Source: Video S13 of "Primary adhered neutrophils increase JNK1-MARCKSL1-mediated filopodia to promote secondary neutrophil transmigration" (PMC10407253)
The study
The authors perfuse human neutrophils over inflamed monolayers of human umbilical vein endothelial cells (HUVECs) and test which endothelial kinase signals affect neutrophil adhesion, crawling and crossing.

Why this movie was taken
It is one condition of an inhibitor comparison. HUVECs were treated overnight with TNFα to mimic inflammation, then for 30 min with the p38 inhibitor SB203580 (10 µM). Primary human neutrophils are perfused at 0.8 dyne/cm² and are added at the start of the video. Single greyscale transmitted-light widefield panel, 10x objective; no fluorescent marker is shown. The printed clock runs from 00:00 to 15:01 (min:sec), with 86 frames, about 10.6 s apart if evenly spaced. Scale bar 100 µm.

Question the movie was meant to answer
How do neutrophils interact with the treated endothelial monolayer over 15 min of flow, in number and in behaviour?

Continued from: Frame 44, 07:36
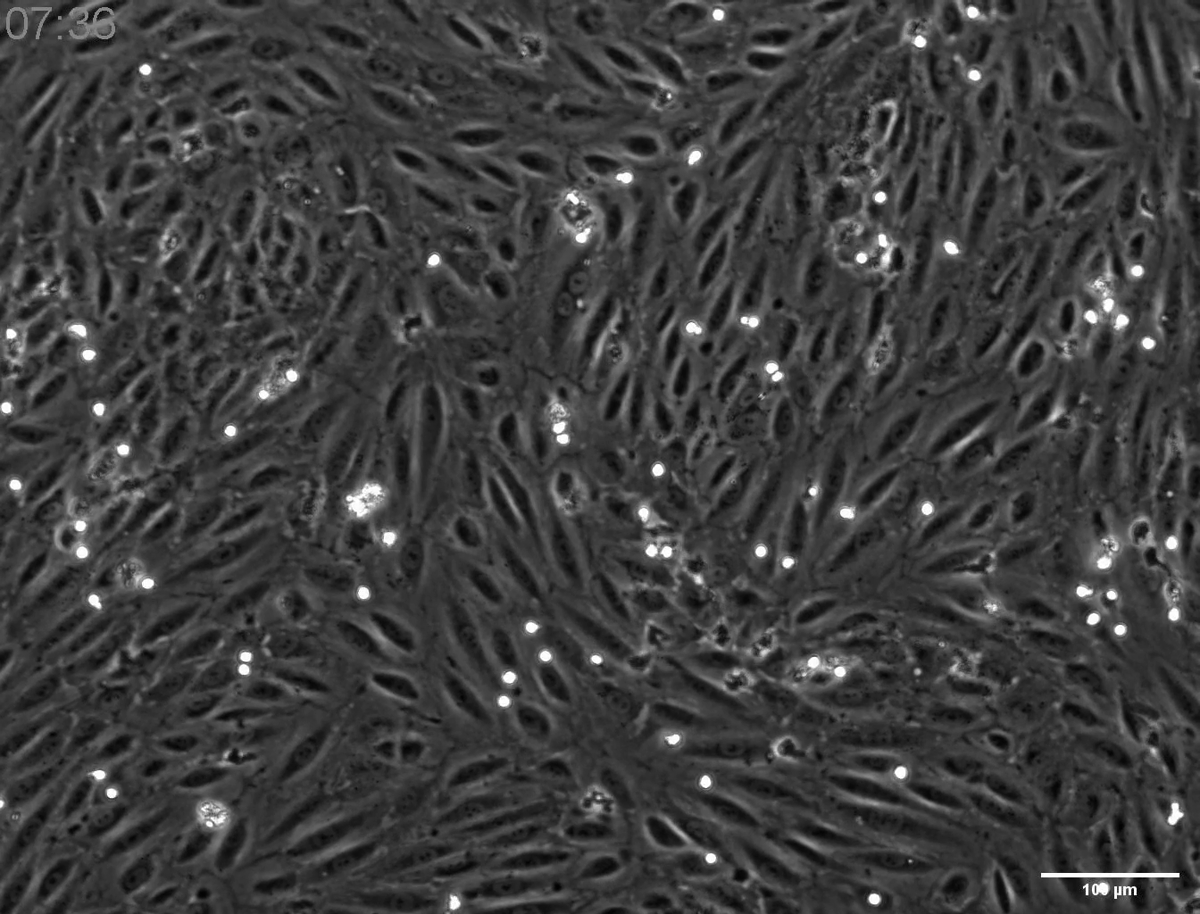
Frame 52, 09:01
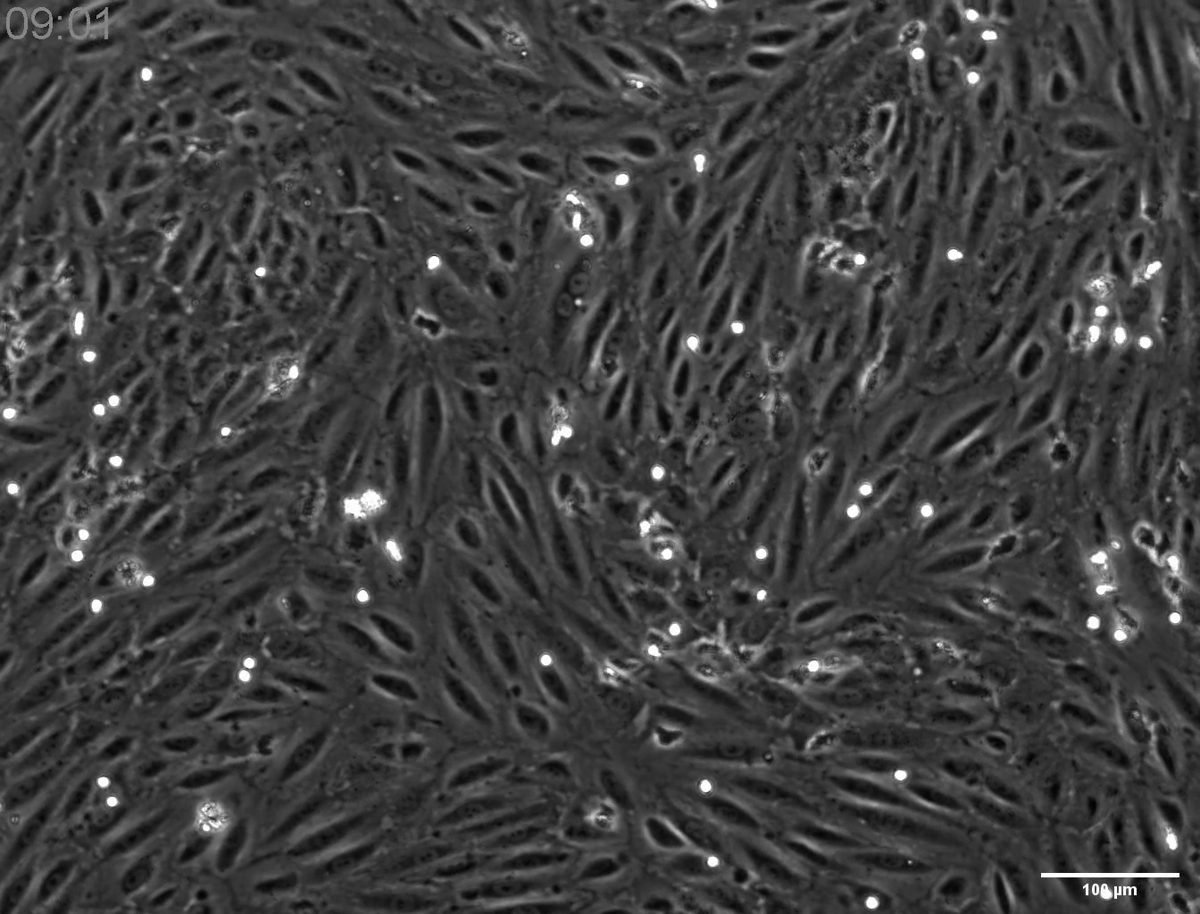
Neutrophils that have probably crossed now appear to be migrating beneath the endothelium. A dark, lobed body right of centre moves about 20 µm along its spindle-shaped HUVEC, stretching out by 08:18. This argues against endothelial damage there and fits actin-driven crawling below the monolayer.

Two sequences link crossing to this phase. A small bright neutrophil right of the column flattens into a granular body by 08:08, then shifts roughly 20 µm along neighbouring HUVECs. Above it, a held pair shrinks to one bright dot by 08:50 and loses that by 09:01, leaving dull granular patches. Other flat bodies grow branched, so extreme spreading above the HUVECs remains possible for some.

Bright cells fall to about 65-70. Detachment contributes: several column cells vanish without an obvious dark remnant. Capture still continues, with one newcomer beside a held neighbour at 09:01, while two other arrivals last only one frame. Probable crossing clearly proceeds here; without a control, p38's influence on its rate stays open.

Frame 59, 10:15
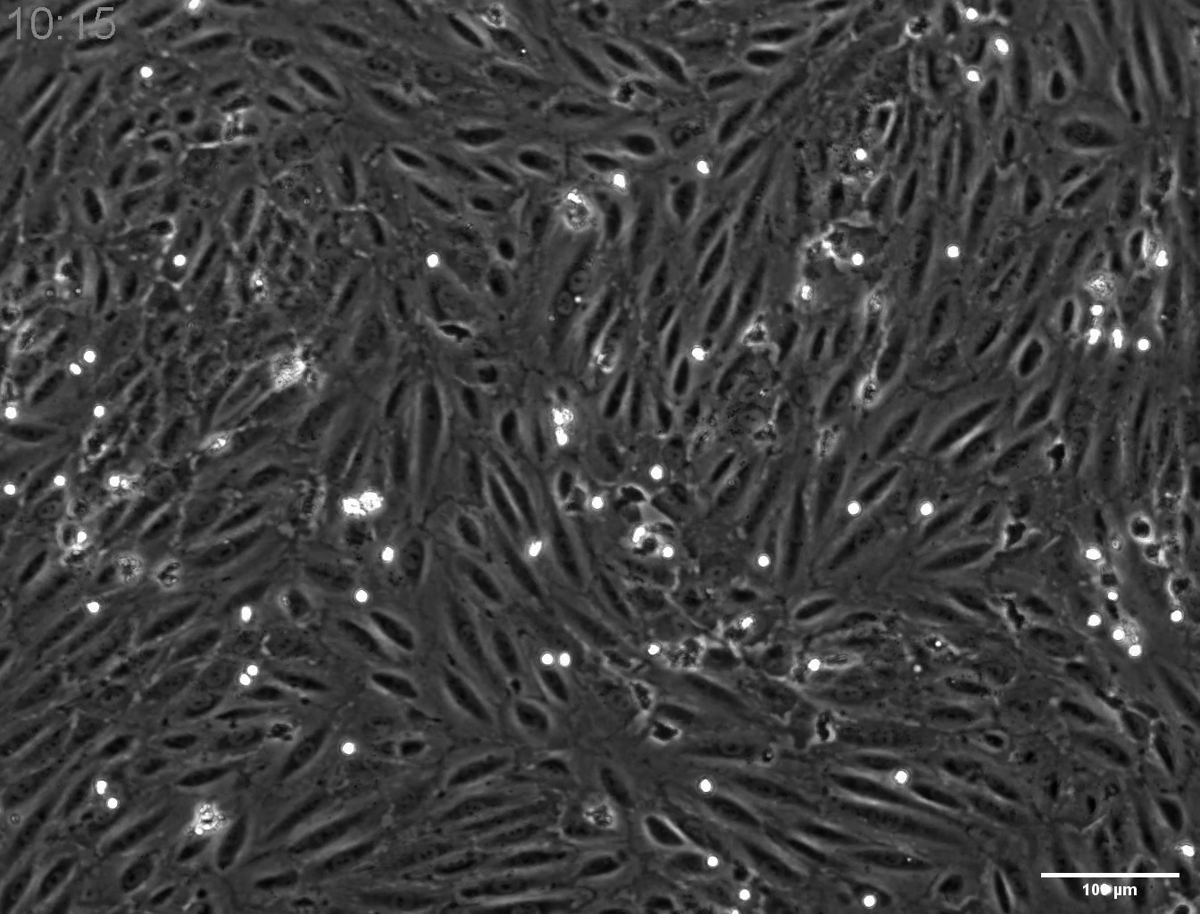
Neutrophils continue to leave the bright, surface-bound state, mostly on the left side of the monolayer, but late capture now offsets the losses: bright cells hold at about 65-70 rather than falling further. At least three held cells on the left change in place or nearby into dull, granular bodies, one within about 20 s, as expected when actin-driven flattening carries them below the HUVECs.

A neutrophil to the lower right of the column shows a fuller sequence. It crawls steadily about 20 µm between HUVECs in 74 s, then flattens and dims from about 09:54, probably on finding a permissive site. It remains partly bright, so crossing is unfinished.

Cells that have probably crossed keep migrating: a dark body left of centre stretches and shifts about 20 µm, and granular ones toward the right move roughly 13 µm. More dark, lobed bodies stand out in the right half.

Release also contributes. One of a held pair vanishes within 10 s, too fast for most crossings seen here. A newcomer left of the column holds from 09:54, but others last one frame.

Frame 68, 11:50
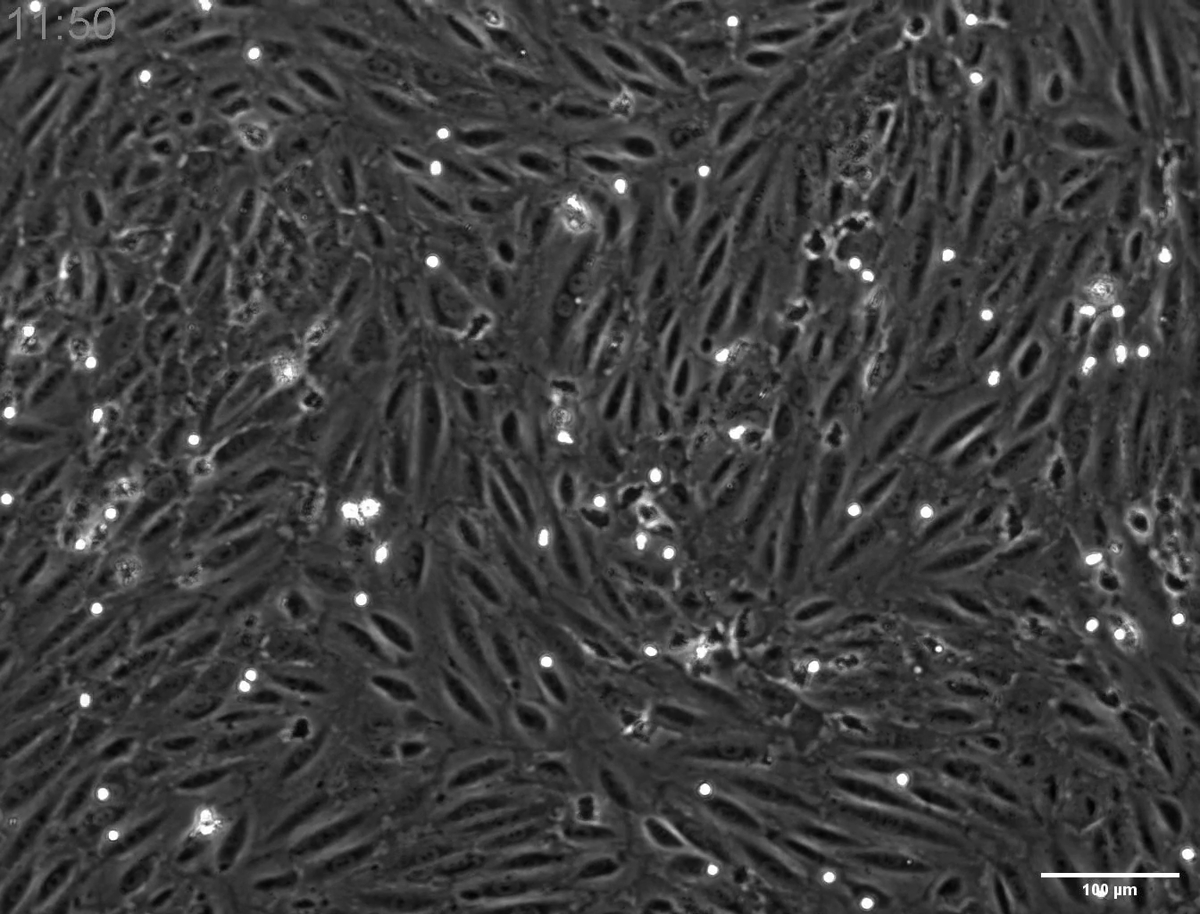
Capture and loss are now nearly balanced: bright surface-bound neutrophils number about 60, although several at 11:50 have only just appeared and may still be rolling. Selectin-mediated capture therefore continues late. A newcomer below the upper-right group holds from 11:19. Another, caught left of it at 10:57, shifts about 15 µm, then becomes lobed by 11:40, so arrest and polarisation can occur within a minute.

Neutrophils leave by different routes. Right of centre, one bright cell dulls by 10:36 and becomes a dark, lobed body by 10:57, as expected of crossing. A round cell lower down slides about 15 µm, then vanishes by 11:19 without a visible remnant, more likely by bond failure and release.

Crawling also persists above the HUVECs: one bright neutrophil right of centre advances about 15 µm, roughly 10 µm/min, consistent with actin-driven migration. Among probable crossed cells, the dark body left of centre shifts another 15-20 µm, while one toward the right mainly reshapes, so migration beneath the monolayer probably varies between cells.

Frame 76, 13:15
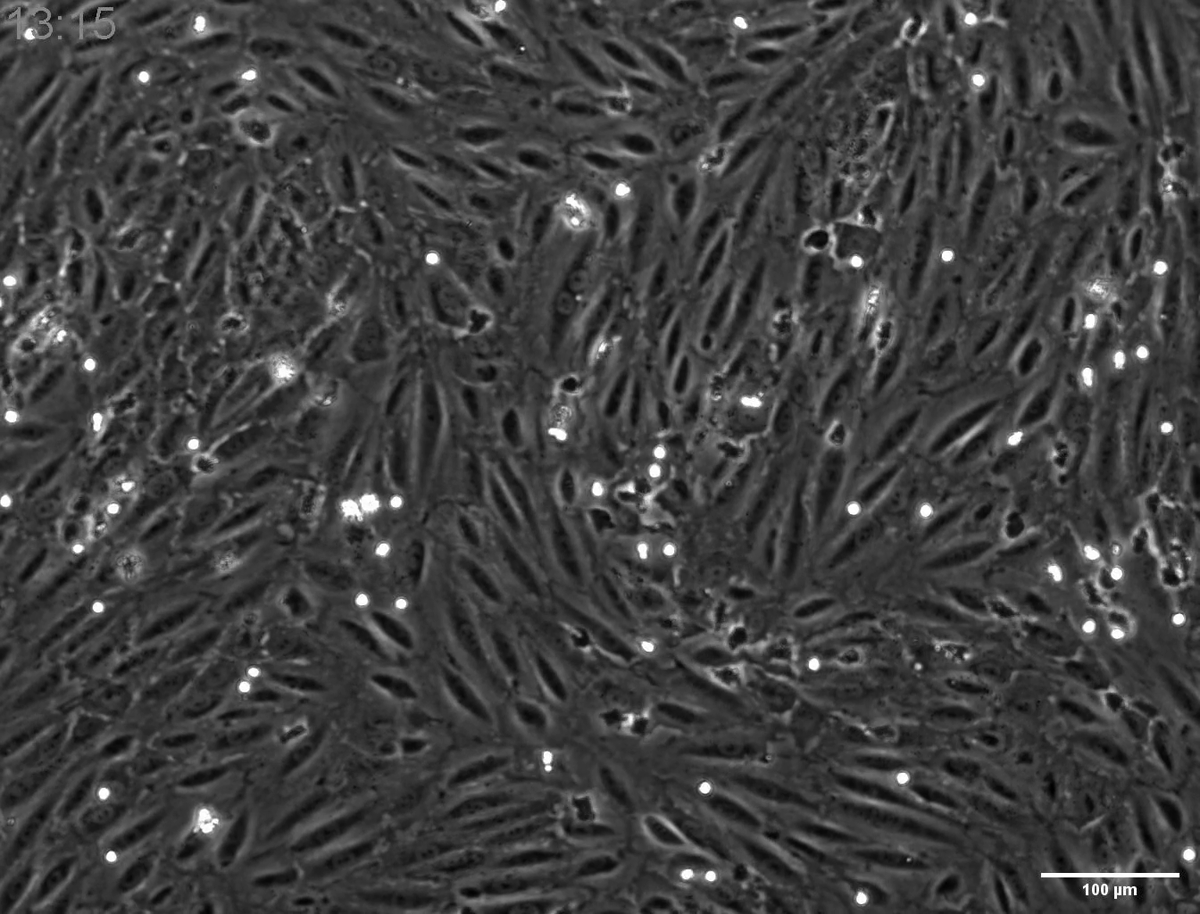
Firm binding remains reversible this late, so capture, slipping and probable crossing balance at about 60 bright neutrophils. Right of centre, an elongated neutrophil crawls about 18 µm in 75 s, then a similar cell sits almost 30 µm farther on after 10 s. That is too fast for crawling: its bonds probably failed and re-formed downstream, unless another cell replaced it. Meanwhile a pair of held neighbours stays fixed, which rules out field drift.

New arrivals take different paths. One held near the lower-right group from 12:22 becomes irregular and moves about 10 µm, opposite to the slips, so active, integrin-supported crawling is likely. Another shifts about 15 µm in 10 s before leaving, consistent with slow selectin rolling.

Crossing probably continues: an upper-centre cell dulls in place between 12:43 and 13:05, leaving a granular body. Below the centre, ragged bright material gives way to dark, lobed bodies. The dark body left of centre, mobile before, now hardly moves, so migration beneath the HUVECs seems intermittent.

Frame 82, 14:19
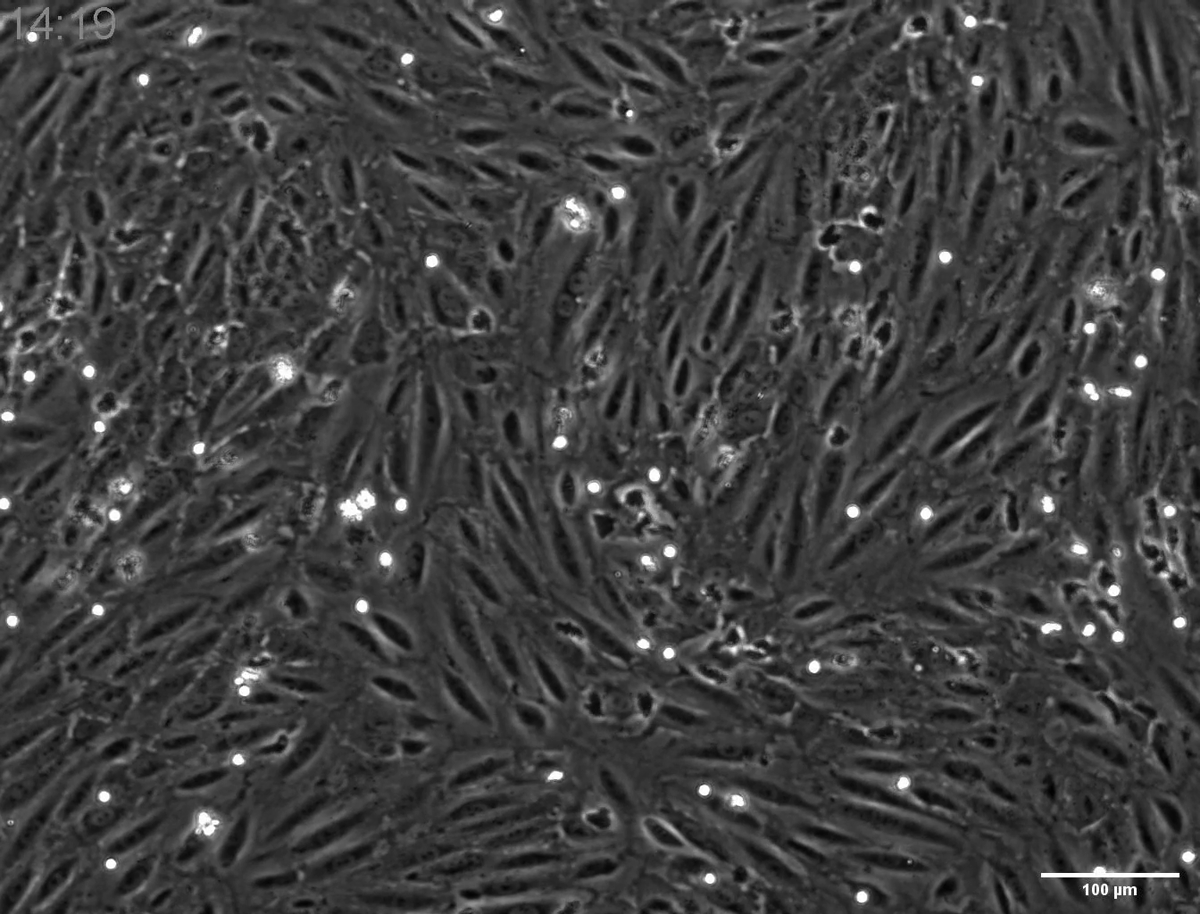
Neutrophil recruitment remains near steady state at about 60 bright cells, while some bound neutrophils slide and re-arrest. The elongated neutrophil right of centre makes two more steps of about 30 µm in 10 s each, then from 13:36 stays within several µm. The repeat makes cell replacement less likely. At about 3 µm/s, this fits selectin-supported rolling after firm bonds failed, ended by renewed integrin binding. Two round neutrophils beside its path never move.

The cell beside the lower-right group, probably the earlier newcomer, now moves about 40 µm in uneven steps in the slip direction. That is too fast for crawling alone, so slipping probably contributes. Above it, another neutrophil elongates and shifts about 20 µm, more like active migration.

Below the centre, a ragged bright patch becomes two dark, lobed bodies by about 14:00, consistent with crossing being completed. Yet a bright pair right of centre vanishes between 13:26 and 13:36, probably by release, while a newcomer in the column holds from 13:47. The HUVECs remain confluent.

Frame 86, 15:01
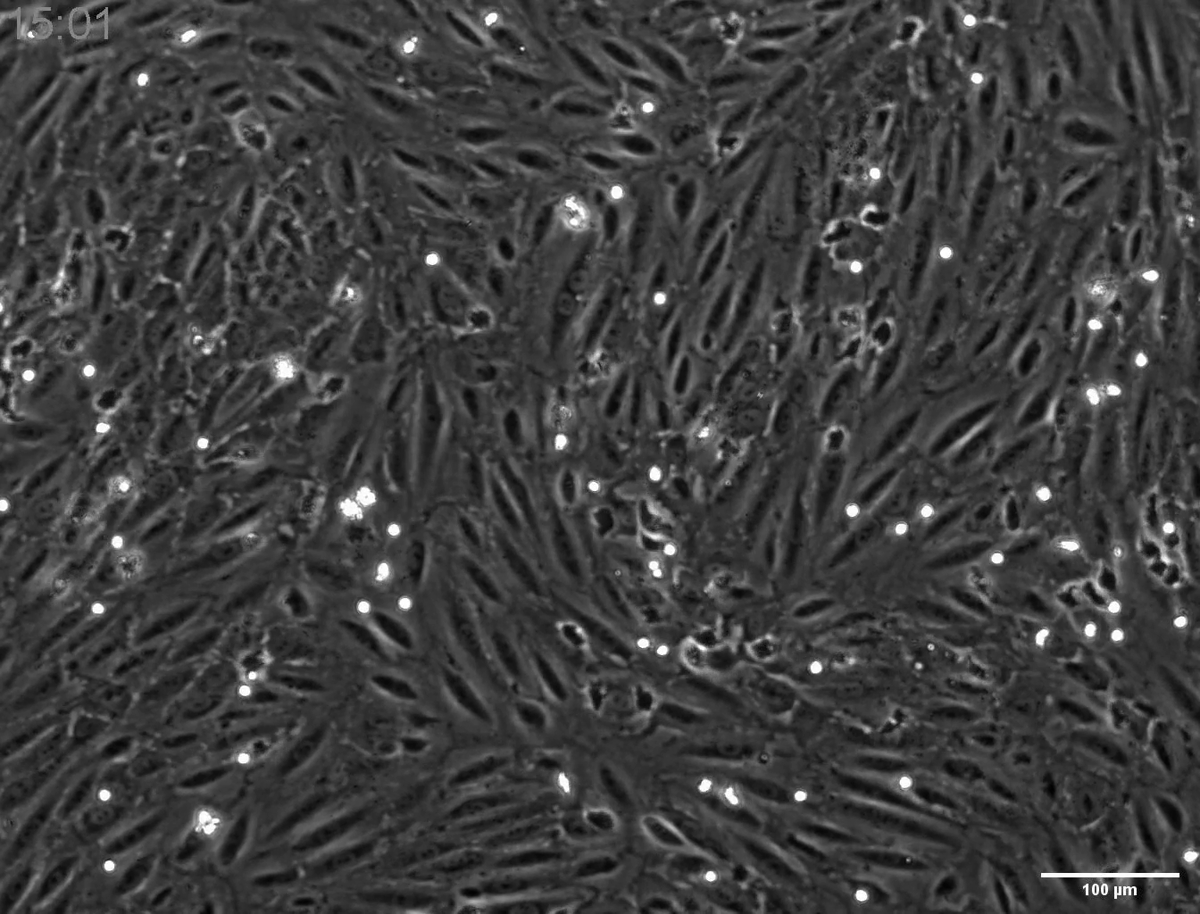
Recruitment ends in turnover rather than arrest alone: bright neutrophils remain at roughly 65-70, as late capture offsets slipping, release and probable crossing. One newcomer, beside dark lobed bodies at upper right, holds from 14:40. Several other bright cells are new at 15:01, too late to tell rolling from arrest. Beside the debris-like clump left of centre, one neutrophil slides about 45 µm in 10 s to a long-held round cell at 14:50, but the contact does not last: by 15:01 the two have parted and both sit farther down the flow, consistent with selectin rolling and with dislodging of the held cell. Just below, a held round cell becomes bilobed from 14:40, probably by actin-driven polarisation, though a second cell joining it is possible. The elongated neutrophil that had slid downstream right of centre creeps about 9 µm back against the flow, so its re-arrest supports active crawling.

Crossing probably continues. A bright cell at the left edge dwindles until a dark body remains, and below the centre ragged bright material gives way to dark, bright-rimmed bodies. More dark lobed bodies also stand out near the lower-right group.

Overall, this inflamed HUVEC monolayer supported capture, arrest, crawling and probable crossing, and stayed confluent. If p38 was inhibited, none of these steps was abolished; any change in rate needs the matched control.

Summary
This model of an inflamed vessel wall captures neutrophils from flow and lets some of them crawl and probably cross. Selectins are known to slow such cells, and β2 integrins binding ICAM-1 to hold them; neither is labelled here. At 00:00 the HUVEC monolayer is confluent with no adherent neutrophil population. Fast cells streak past at 01:56, with only rare early captures; tethering is widespread by 02:28, and firm arrest accumulates from 02:39. Sharp bright cells peak at roughly 150 between 03:32 and 03:53. Polarisation is reasonably clear by 03:32 and crawling by 04:25, at roughly 6-13 µm/min across the flow and later partly against it. Probable crossing starts early: one neutrophil turns from bright and round to dark and lobed between 03:32 and 03:53, another by 04:25, and many more follow from about 05:00, consistent with actin-driven passage beneath the HUVECs. Some of these bodies then move 15-20 µm. Crossing and detachment reduce bright cells to about 65-70 by 09:01. Late capture then balances losses to 15:01, among more dark, lobed bodies, with the HUVECs still confluent.

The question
This movie answers the question partly. It describes the interaction well: bright round neutrophils rise from essentially none at 00:00 to about 100 at 03:00 and 150 at 03:32-03:53, then fall to 125 at 04:25, 100 at 06:00 and 65-70 from 09:01 to 15:01. The fall is not simply lost adhesion, because dark or granular bodies replace many bright cells. Crawling shows from 03:42 to 05:07, and probable crossing from 03:32 onward, frequent from 05:07. Counts carry an error of about 10%, and crossing is inferred from contrast. If this is the SB203580 condition, capture, crawling and probable crossing were not abolished. Counted the same way, with short streaks included, a neighbouring movie that is probably the mock control peaks at a similar number (about 175 against 170) and falls by a similar share, to about 67 against 75, whereas the one that is probably JNK inhibition peaks near 100. These are single, unlabelled movies, so they suggest that adhesion was not reduced here but do not settle the rate of crossing.

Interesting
1. Probable crossing clusters in the centre and at lower right, where dark bodies gather by 15:01. On other inflamed endothelium, uneven ICAM-1 sets such hotspots (PMC9827561); here simply more capture there could also explain it. Clustering: fairly sure; cause: unsure. Test by comparing crossing per arrested cell with live VE-cadherin and ICAM-1 maps.

2. Arrest sometimes fails after crawling. At 13:04-13:36, an elongated neutrophil moves in three steps of about 26-33 µm per 10 s, stops, then creeps back against the flow by 15:01. After 03:42, sudden shifts along the flow axis point almost always downstream, suggesting integrin bonds fail and selectins catch the cell again. Fairly sure of the slipping; the bonds are a guess. Test with faster imaging of labelled neutrophils and late E-selectin or β2-integrin blockade.

3. Some neutrophils stay round and bright while others polarise: roughly 20 bound by 04:25 can be followed to 15:01, many creeping only a little downstream, including two left and right of centre. They may be weakly activated, damaged, or on endothelium lacking chemokine. Persistence: fairly sure; cause: a guess. Test with viability and active-integrin markers, calcium imaging, and added chemokine.

